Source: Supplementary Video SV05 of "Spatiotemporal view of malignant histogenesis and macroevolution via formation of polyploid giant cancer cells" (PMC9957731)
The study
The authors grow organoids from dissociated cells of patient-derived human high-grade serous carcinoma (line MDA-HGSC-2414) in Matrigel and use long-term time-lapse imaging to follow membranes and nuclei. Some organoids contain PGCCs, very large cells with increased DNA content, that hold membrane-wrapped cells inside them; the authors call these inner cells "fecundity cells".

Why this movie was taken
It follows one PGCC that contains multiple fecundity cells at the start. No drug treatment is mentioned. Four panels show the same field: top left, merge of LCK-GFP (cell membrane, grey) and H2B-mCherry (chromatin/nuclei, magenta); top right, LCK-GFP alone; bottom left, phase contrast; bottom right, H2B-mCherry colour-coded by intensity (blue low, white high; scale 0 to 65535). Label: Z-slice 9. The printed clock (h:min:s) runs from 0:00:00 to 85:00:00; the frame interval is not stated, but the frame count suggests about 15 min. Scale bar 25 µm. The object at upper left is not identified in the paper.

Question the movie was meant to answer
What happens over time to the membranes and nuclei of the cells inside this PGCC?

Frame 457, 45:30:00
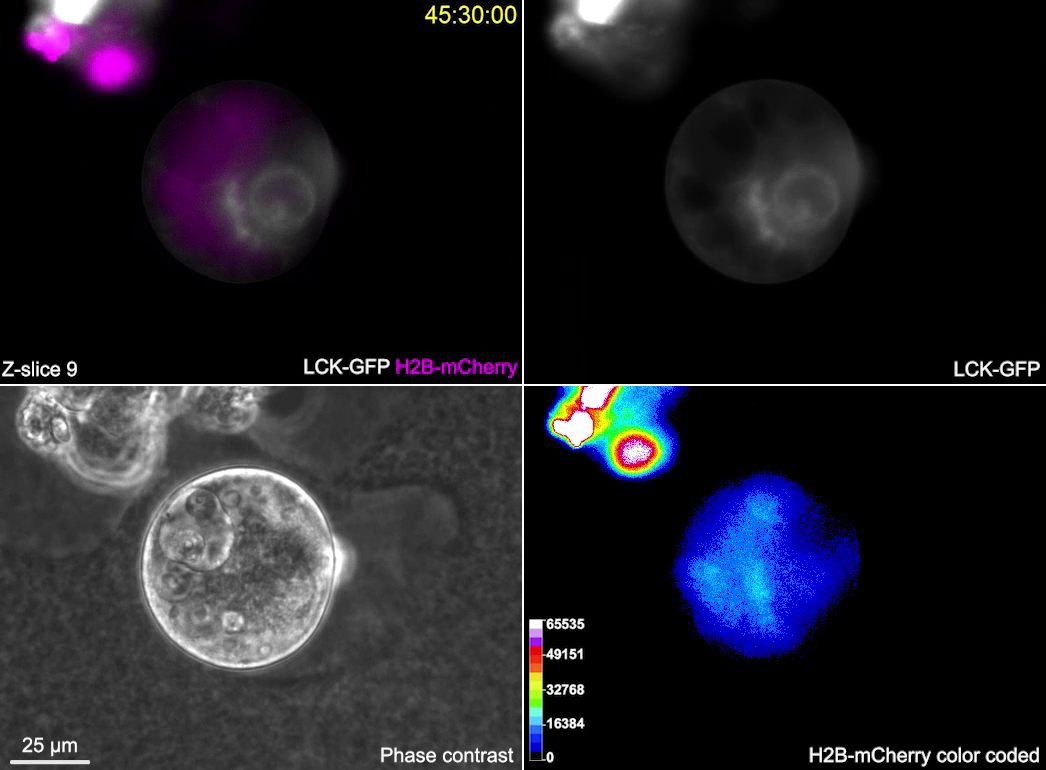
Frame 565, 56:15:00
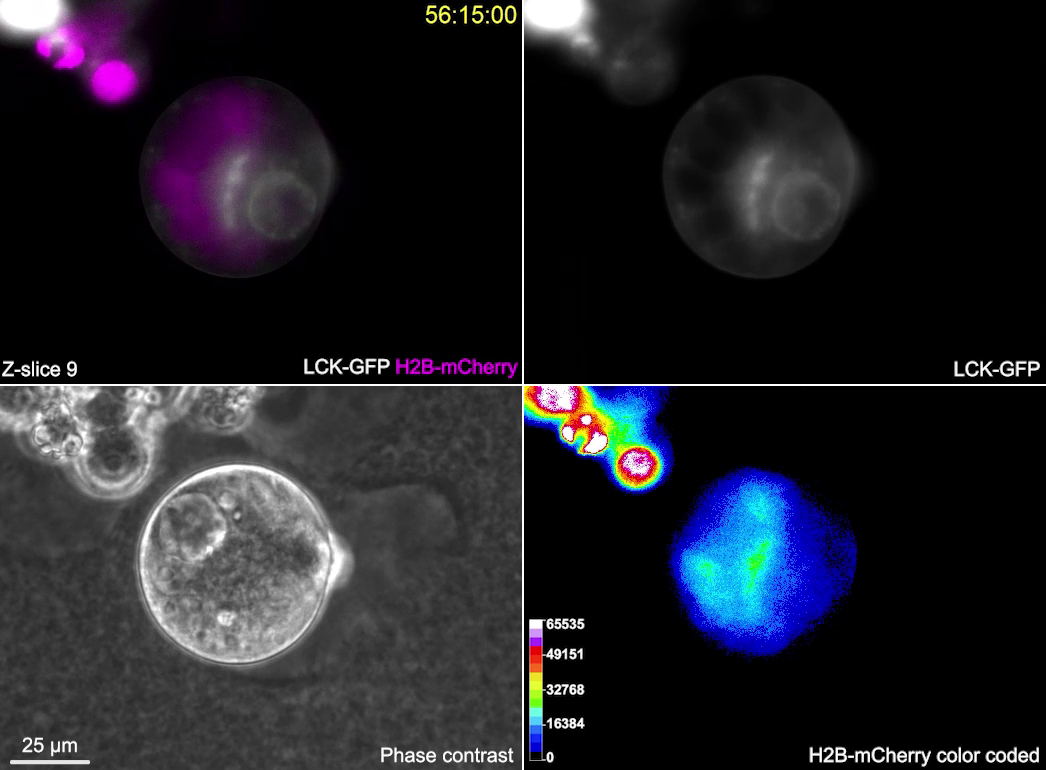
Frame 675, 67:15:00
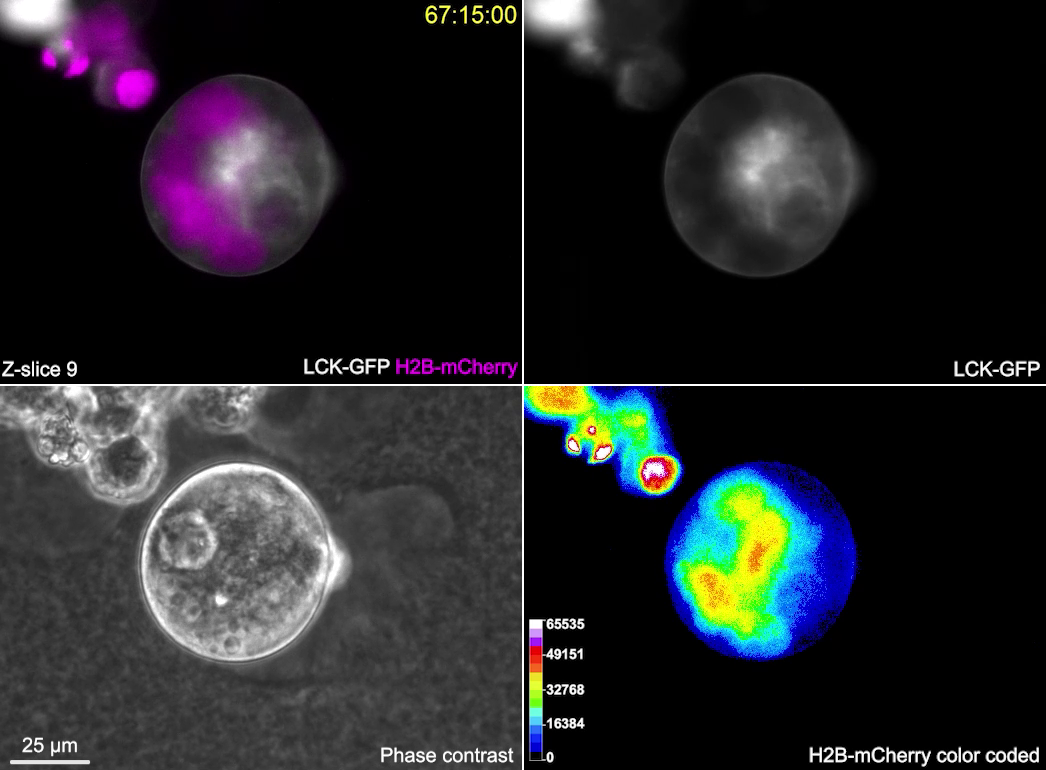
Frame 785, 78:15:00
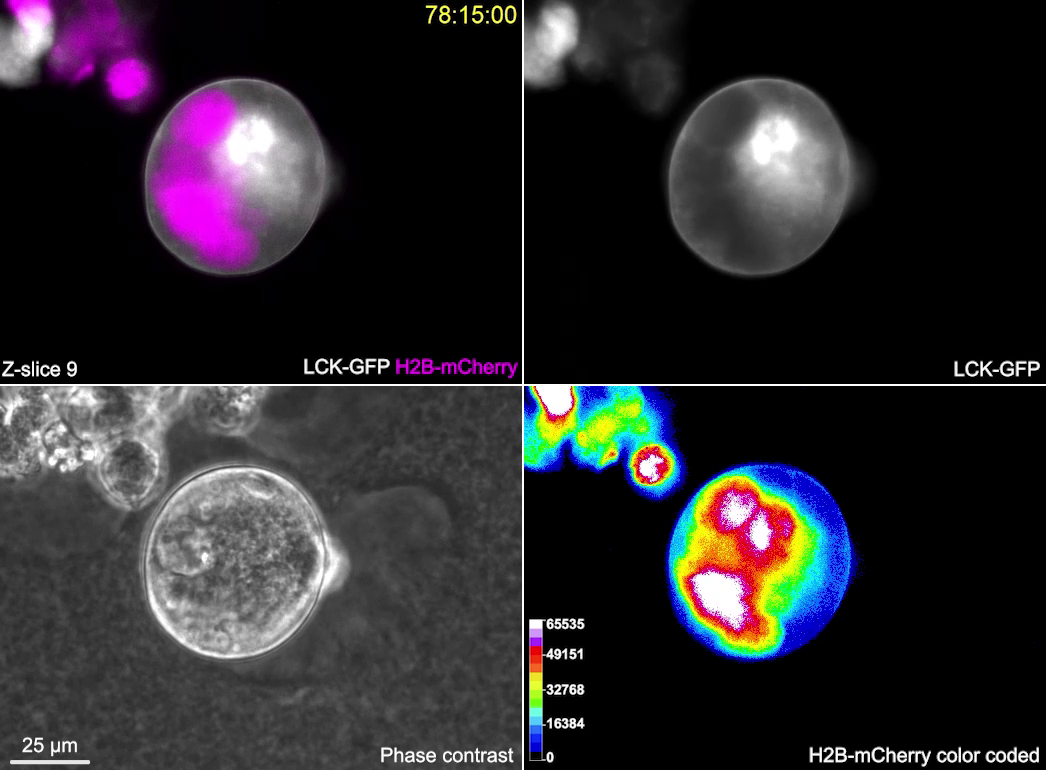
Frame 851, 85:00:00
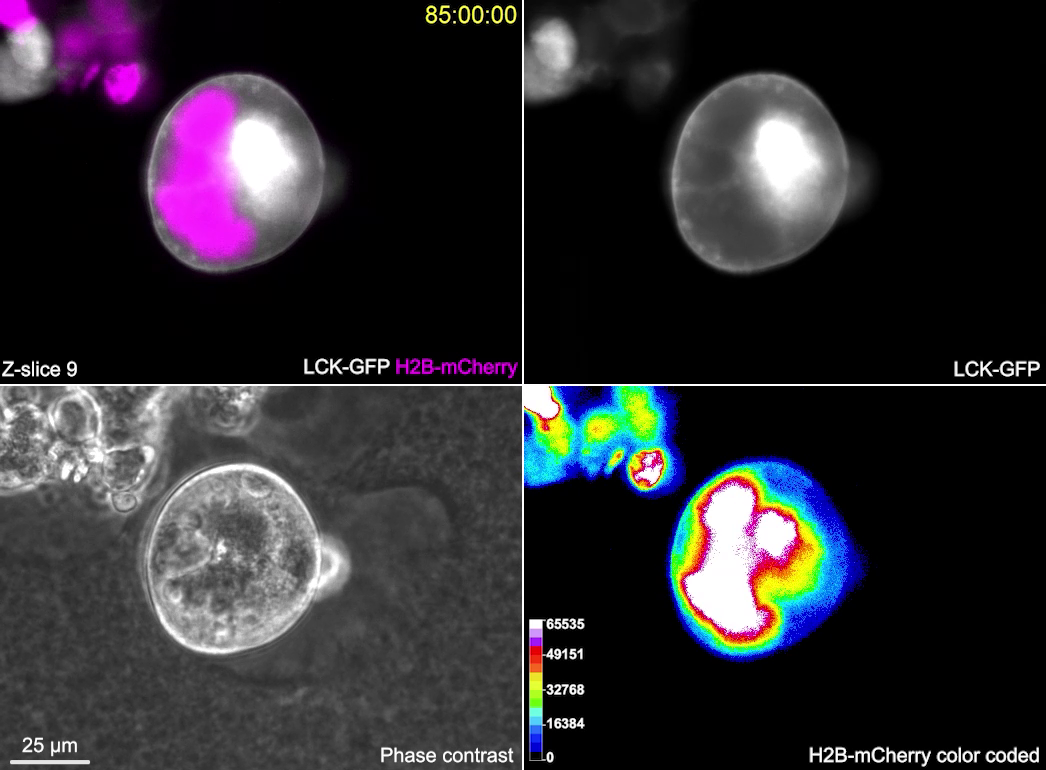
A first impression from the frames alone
Both reporters fall for about two days, then recover in the host shortly after the last enclosed cells lose their chromatin. Seen: H2B-mCherry and LCK-GFP fade across the giant cell until about 47:00 to 49:00. The last two clustered fecundity cells lose H2B at about 44:00 and 45:00. Both reporters then rise, and H2B reaches the display limit. Over the same late period the neighbour's large H2B mass dims. Its intact nucleus shows no comparable sustained rise, which weakens a gain or exposure explanation. Established: bleached fluorophore does not recover on this scale, so a real rise needs new reporter or more labelled material in the plane. Inference: the host may pass from low synthesis (quiescence or stress) to renewed expression, perhaps helped by digested cell material or freed from competition or stress caused by its inner cells. One cell and one coincidence in time cannot show cause, and axial movement of host nuclei remains open.

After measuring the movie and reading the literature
Giant cell dims, then both reporters brighten again
One giant ovarian cancer cell holding smaller cells dimmed for about two days and then became bright again in both of its fluorescent labels, but whether the loss of its last inner nuclei triggered this is untested, and parts of the host stopped dimming before those nuclei vanished.

First, what could not be tested: the full z-stack, raw intensities, exposure settings, synthesis, cell cycle and digestion block. The cause of the recovery is therefore open.

What is seen is strong for one cell. LCK-GFP in the giant cell falls from 91 to 38 display units and climbs to 119; decoded H2B-mCherry falls from about 18,900 to 6,690 and climbs to at least 38,900 with saturation. The whole-cell minima are at about 46.5 h and 47.5 h. Radius holds, the matrix does not shift and background phase has no step near the turn. A neighbouring nucleus box stays low, although other neighbour areas brighten late as objects move in. A real gain of reporter in the host is the best reading, about 80%.

The link with inner-cell death is weak. The last two chromatin-bearing bodies hollow out and vanish at about 44 and 45 h, and fast growth starts 1-5 h later. But their own fading pulls the whole-cell minimum late. Two host quadrants bottom at 36 and 39 h and creep up 5-12% by 48 h. LCK quadrants scatter from 32 to 48 h. The loss rate had slowed since about 24 h. A membrane-ringed body that the authors arrow at 45:00 persists to about 68 h, so only chromatin-bearing bodies have gone.

Other movies do not repeat the joint recovery: 0 of 2 further giant-cell sequences measured. SV03 section 1 shows LCK falling, jumping at a medium-change file boundary, falling again and rising four-fold, with only a 28% H2B increase. I first took this as recovery without inner-cell loss; on re-check a body may have been expelled just before that rise, so it counts neither way. SV06 section 1 loses both reporters and never recovers.

The paper shows dim and bright stages in Fig. 5A but says released nuclei fused into a giant nucleus. The last inner nuclei here appear to fade in place, and a 5.8-fold rise after they vanish is hard to explain by inheritance. The images of Fig. S7A were not seen.

The nearest opened paper, PMC5601622, reports that hosts scavenge nutrients from ingested cells and proliferate better. What remains new is one two-reporter time course in an untreated giant cell, with no cause shown. I put 45% on host-autonomous recovery, 20% on cumulative feeding, and about 13-15% on a trigger by the last deaths.

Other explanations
1) Host-autonomous change in expression (cell-cycle state, promoter silencing lifted, recovery from handling or light): about 45%, untested. For: slowing decline and early host turn. Against: no marker of cycle or synthesis.
2) Cumulative feeding from earlier digested inner cells (several bodies vanish from about 20 h): about 20%, untested.
3) Inner fluorophore passed to host, including the authors' nuclear fusion: under 10%. For: the paper's own reading. Against: the last inner nuclei hollow and fade in place; the signal rises 5.8-fold after they vanish and ends about twice the 0 h level. Nuclei in other slices cannot be seen.
4) Axial movement or reorganisation bringing host nuclei into slice 9: about 10%. Against: smooth rise of both colours over 37 h at constant radius; only the full stack can settle it.
5) Gain, exposure or unmarked medium change: about 5%. Against: no step at 44-50 h, neighbour nucleus box does not rise. For: SV03 LCK does jump at a medium-change boundary; some neighbour areas brighten late.

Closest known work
Nearest opened: PMC5601622, hosts scavenge nutrients from ingested losers and gain a nearly 10-fold proliferative advantage under starvation. Same: host benefits from digested inner cells. Differs: population result, no reporter time course. PMC5624876 (opened): five stages of inner-cell degradation, with the outer cell rounding and flattening again. Same: host shape recovers. Differs: no reporter kinetics. PMC10870057 (abstract only): dormant PGCCs recover after treatment. PMC4417590 (abstract only): reversible silencing of CMV-driven lentiviral GFP. LEFT AS NEW: only the two-reporter fall and rise in one untreated PGCC; ten or fewer searches cannot show it is unreported.

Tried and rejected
Merge magenta as the H2B measure: rejected, the merge is not a simple sum of channels and shows no dip. Focus, drift and gain: disfavoured, not excluded. Neighbour's upper-left mass as a control: rejected, objects move in and out. Phase decorrelation as vitality: inconclusive. SV03 as a counterexample to the trigger: withdrawn on re-check, because an inner body may have been expelled before its LCK rise. Early SV03 LCK: background raised, so net values used.

